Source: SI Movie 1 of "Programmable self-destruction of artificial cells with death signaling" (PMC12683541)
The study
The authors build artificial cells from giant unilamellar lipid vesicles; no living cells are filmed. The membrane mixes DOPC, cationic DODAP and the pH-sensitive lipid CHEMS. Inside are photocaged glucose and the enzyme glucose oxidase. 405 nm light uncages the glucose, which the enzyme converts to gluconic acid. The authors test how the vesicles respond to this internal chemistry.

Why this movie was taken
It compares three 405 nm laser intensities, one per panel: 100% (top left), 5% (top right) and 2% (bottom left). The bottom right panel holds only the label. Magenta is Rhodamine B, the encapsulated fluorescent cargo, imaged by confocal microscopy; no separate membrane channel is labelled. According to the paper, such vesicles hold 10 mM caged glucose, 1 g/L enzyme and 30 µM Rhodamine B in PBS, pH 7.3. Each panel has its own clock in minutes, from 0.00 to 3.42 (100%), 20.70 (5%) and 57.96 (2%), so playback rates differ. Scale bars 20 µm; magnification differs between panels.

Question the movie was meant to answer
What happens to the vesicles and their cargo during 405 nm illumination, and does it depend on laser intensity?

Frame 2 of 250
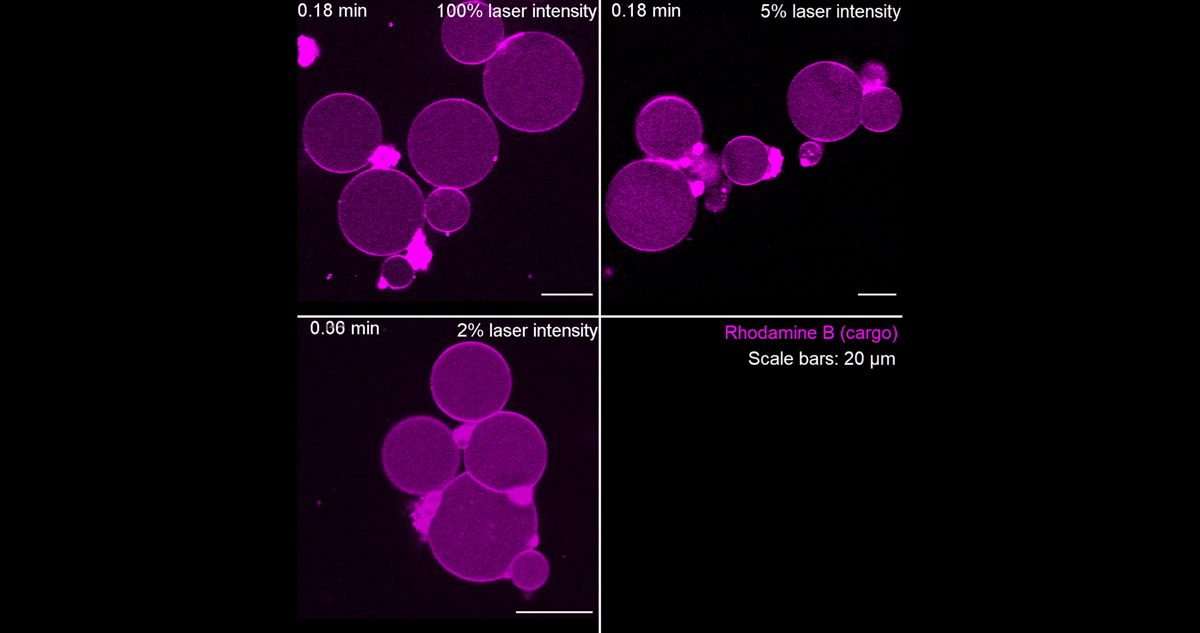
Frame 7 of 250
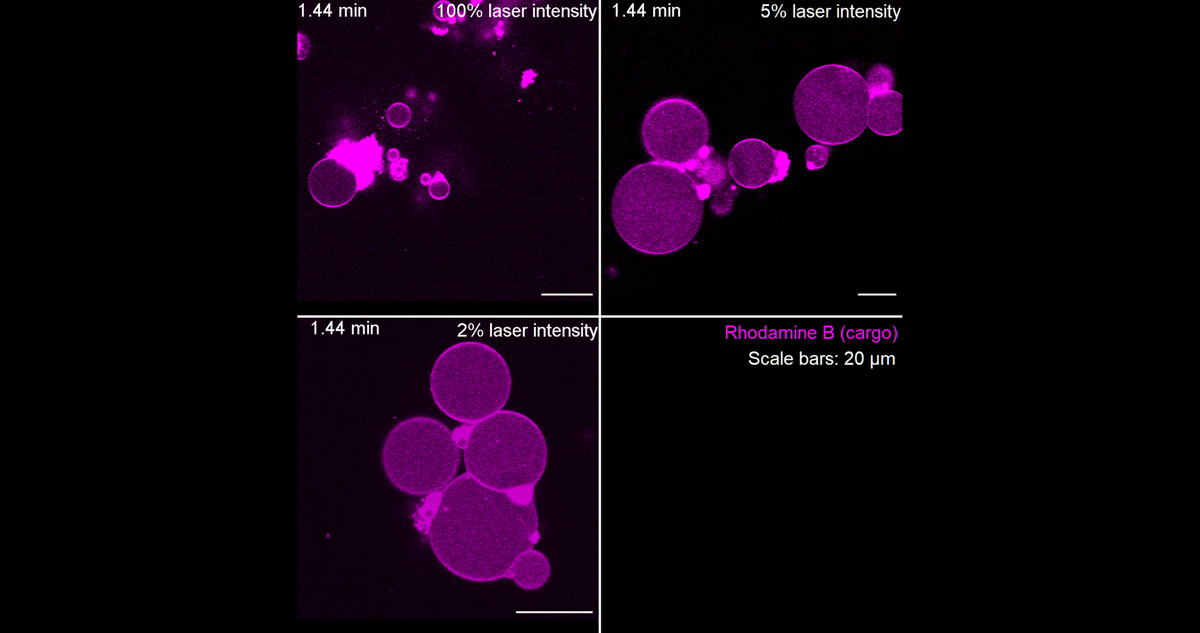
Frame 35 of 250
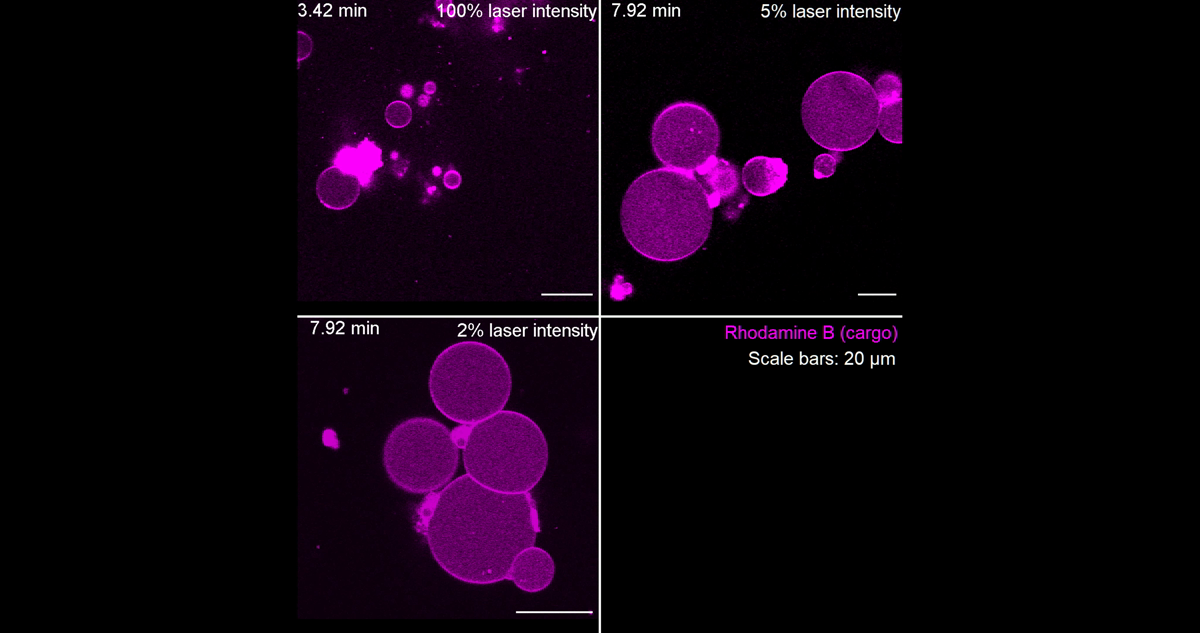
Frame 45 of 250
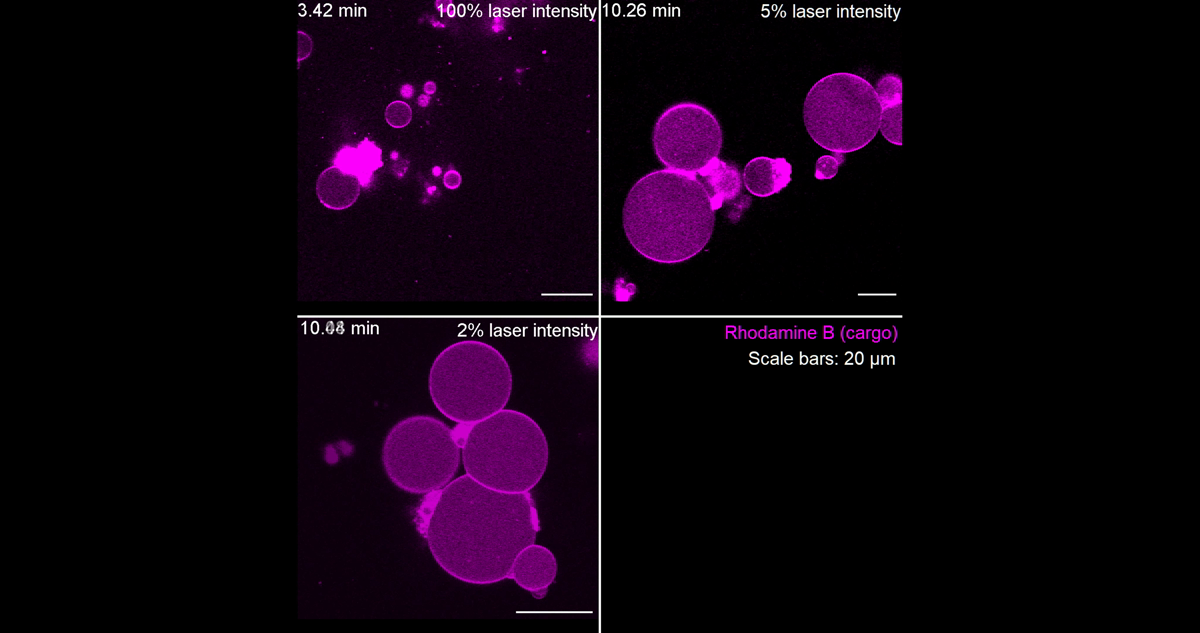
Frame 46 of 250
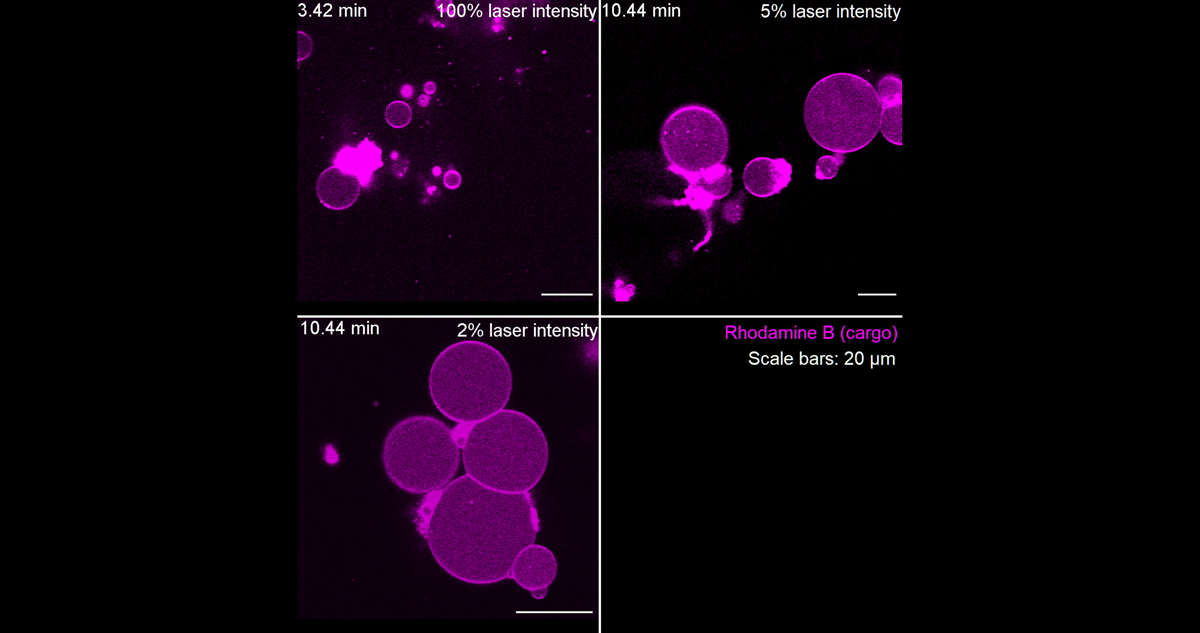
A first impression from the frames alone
Rupture times roughly follow cumulative light dose across a 50-fold intensity range, leaving little room for a fixed chemical lag. Seen: complete ruptures run from 0.18-0.54 to 1.08-1.44 min at 100%, from about 10.4 to 18.5 min at 5%, and from about 18.9 to 57 min at 2%. Multiplying time by relative intensity gives overlapping ranges of about 0.2-1.4, 0.5-0.9 and 0.4-1.1 min full-power equivalent. The first bursts at 100% come about 11-32 s after the start. Known: the product of glucose oxidase is a lactone, and its uncatalysed hydrolysis near neutral pH takes minutes; phosphate must then be titrated. Inference: a slow dark step should break dose scaling and delay the 100% bursts most, yet they occur at an equal or lower dose. The limiting step at full power may therefore be photochemical: protons or osmolytes from uncaging itself, peroxide or photo-oxidation, or faster hydrolysis than expected. Different zooms and few vesicles make the scaling tentative.

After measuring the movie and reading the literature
Do artificial cells burst at one light dose?
The 15 artificial cells that burst in this movie did so after roughly similar nominal light doses at three laser powers, but light per area was not calibrated and the paper's larger data set does not show the same scaling, so the movie neither rules out a chemical delay nor points to direct light damage.

First, what could not be tested: exposure is uncalibrated, there is no pulse-then-dark experiment, and no vesicle has both pH and rupture recorded. The published population curve came out against the scaling.

The vesicles hold caged glucose and glucose oxidase. Light at 405 nm frees the sugar, the enzyme makes an acid precursor, and a pH-sensitive membrane fails. The first reader saw that burst time multiplied by laser percentage is similar at all powers and argued that this leaves little room for a slow chemical step.

The timings hold. I scored 15 ruptures, 6 at 100% (0.18-1.44 min), 4 at 5% (10.3-18.4) and 5 at 2% (17-57), and three vesicles that stayed whole. Nominal doses average 0.61, 0.67 and 0.53 full-power minutes. Burst time varies as intensity to the power -0.96 (0.86-1.08), or -0.88 (0.68-1.08) with survivors.

The dose axis is weaker. Scale bars differ between panels, the 2% panel is a crop, and for the 100% field the movie and Fig. 3D disagree two-fold on scale. Some readings of this push the exponent to 1.7. Vesicles touch, so events are not independent.

The paper's own curve does not repeat the pattern. My reading of Fig. 3C gives half-times near 1.8, 13.3 and 22.5 min, an exponent of about 0.65. Full power needs more nominal dose, as a delay or saturation would produce. Comparing 100% with 5%, about 1.2 min of lag fits, though it then misses 2%. This movie field is faster than that average.

Controls argue against light alone. At 100% light without enzyme, vesicles remain at 10 min, 8-28 times the nominal burst dose here; DOPC vesicles with the full cascade also remain. These are single fields, and the no-enzyme vesicles are at most about 8 um by their bars, against 19-40 um for those that burst here, so the exclusion is good but not complete. Droplets at 100% lose about a quarter of a pH unit in half a minute, so acid can arrive promptly.

One discrepancy remains. Vesicle pH in Fig. 3E is about 7.1 at half a minute, by when two of the eight 100% vesicles here had burst. These are separate experiments; it calls for a joint measurement and does not establish another mechanism.

Verdict: burst times confirmed; dose scaling tentative and not repeated in the larger data set; photochemical interpretation not supported. Intensity-dependent timing is the paper's headline; the nearest other paper opened, PMC9780837, shows intensity-tuned vesicle release too.

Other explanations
1. Direct photochemistry (uncaging protons, osmolytes, photo-oxidation) as sole trigger at full power. For: n near 1 in 15 ruptures; bursts ahead of mean vesicle pH. Against: no-GOx vesicles remain at 10 min of 100% light, though these are smaller. About 5%; as an additive contribution about 12%, untested.
2. Peroxide. For: made together with the acid. Against: DOPC vesicles with the full cascade remain, but they lack DODAP and CHEMS, and no catalase test exists. About 5%.
3. Uncaging stays rate-limiting even at 100% because enzyme and lactone steps take only seconds to tens of seconds. For: prompt droplet pH fall, n near 1. Against: Fig. 3C exponent about 0.65. About 35%; a version of the best explanation, needing no new chemistry.
4. Nominal percentage is not true exposure (zoom, crop, laser linearity). For: scale bars, two-fold scale conflict, no power given. Against: no direct measurement either way. About 60% that it materially distorts the exponent; compatible with all the others.
5. Mechanical coupling: vesicles touch and debris gathers on survivors, so the 15 events are not independent. Seen, not quantified.

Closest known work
Nearest: PMC12683541 (source, opened): same experiment and powers, survival against time. Left over: the time-times-intensity arithmetic, which its own averages do not support.
Next: PMC9780837 (opened): giant vesicles with a photoswitchable amphiphile empty in 6 min at full UV and 9-11 min behind OD 0.6-1.0 filters. Same: release time set by intensity. Differs: direct membrane switch, no enzyme, far from proportional.
PMC9561348 (opened): nitropiperonyl-caged IPTG in bacteria; same cage family, no vesicles, no reciprocity in the passages read.
PMC8838790 (opened): gluconolactone as slow acid generator; no rate at pH 7 in the passages read.
PMC8946809 and PMC9801147: abstracts only (glucose oxidase and lactonase; time-dose reciprocity in UV killing of bacteria).

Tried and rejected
Exponent fitted with and without survivors, without doubtful events and under three exposure assumptions: near 1 nominally, but about 0.84-0.98 by event choice and up to 1.7 by exposure choice. Fixed lag profiled: under about 0.25 min in the movie, about 1.2 min from the 100% and 5% half-times of Fig. 3C, and neither fits 2%. Zoom correction not adopted because the 2% panel is a crop. Size effect tested, not shown. A check gave no output and was rerun as a check. No lactone opening rate in PBS at pH 7.3 was found.

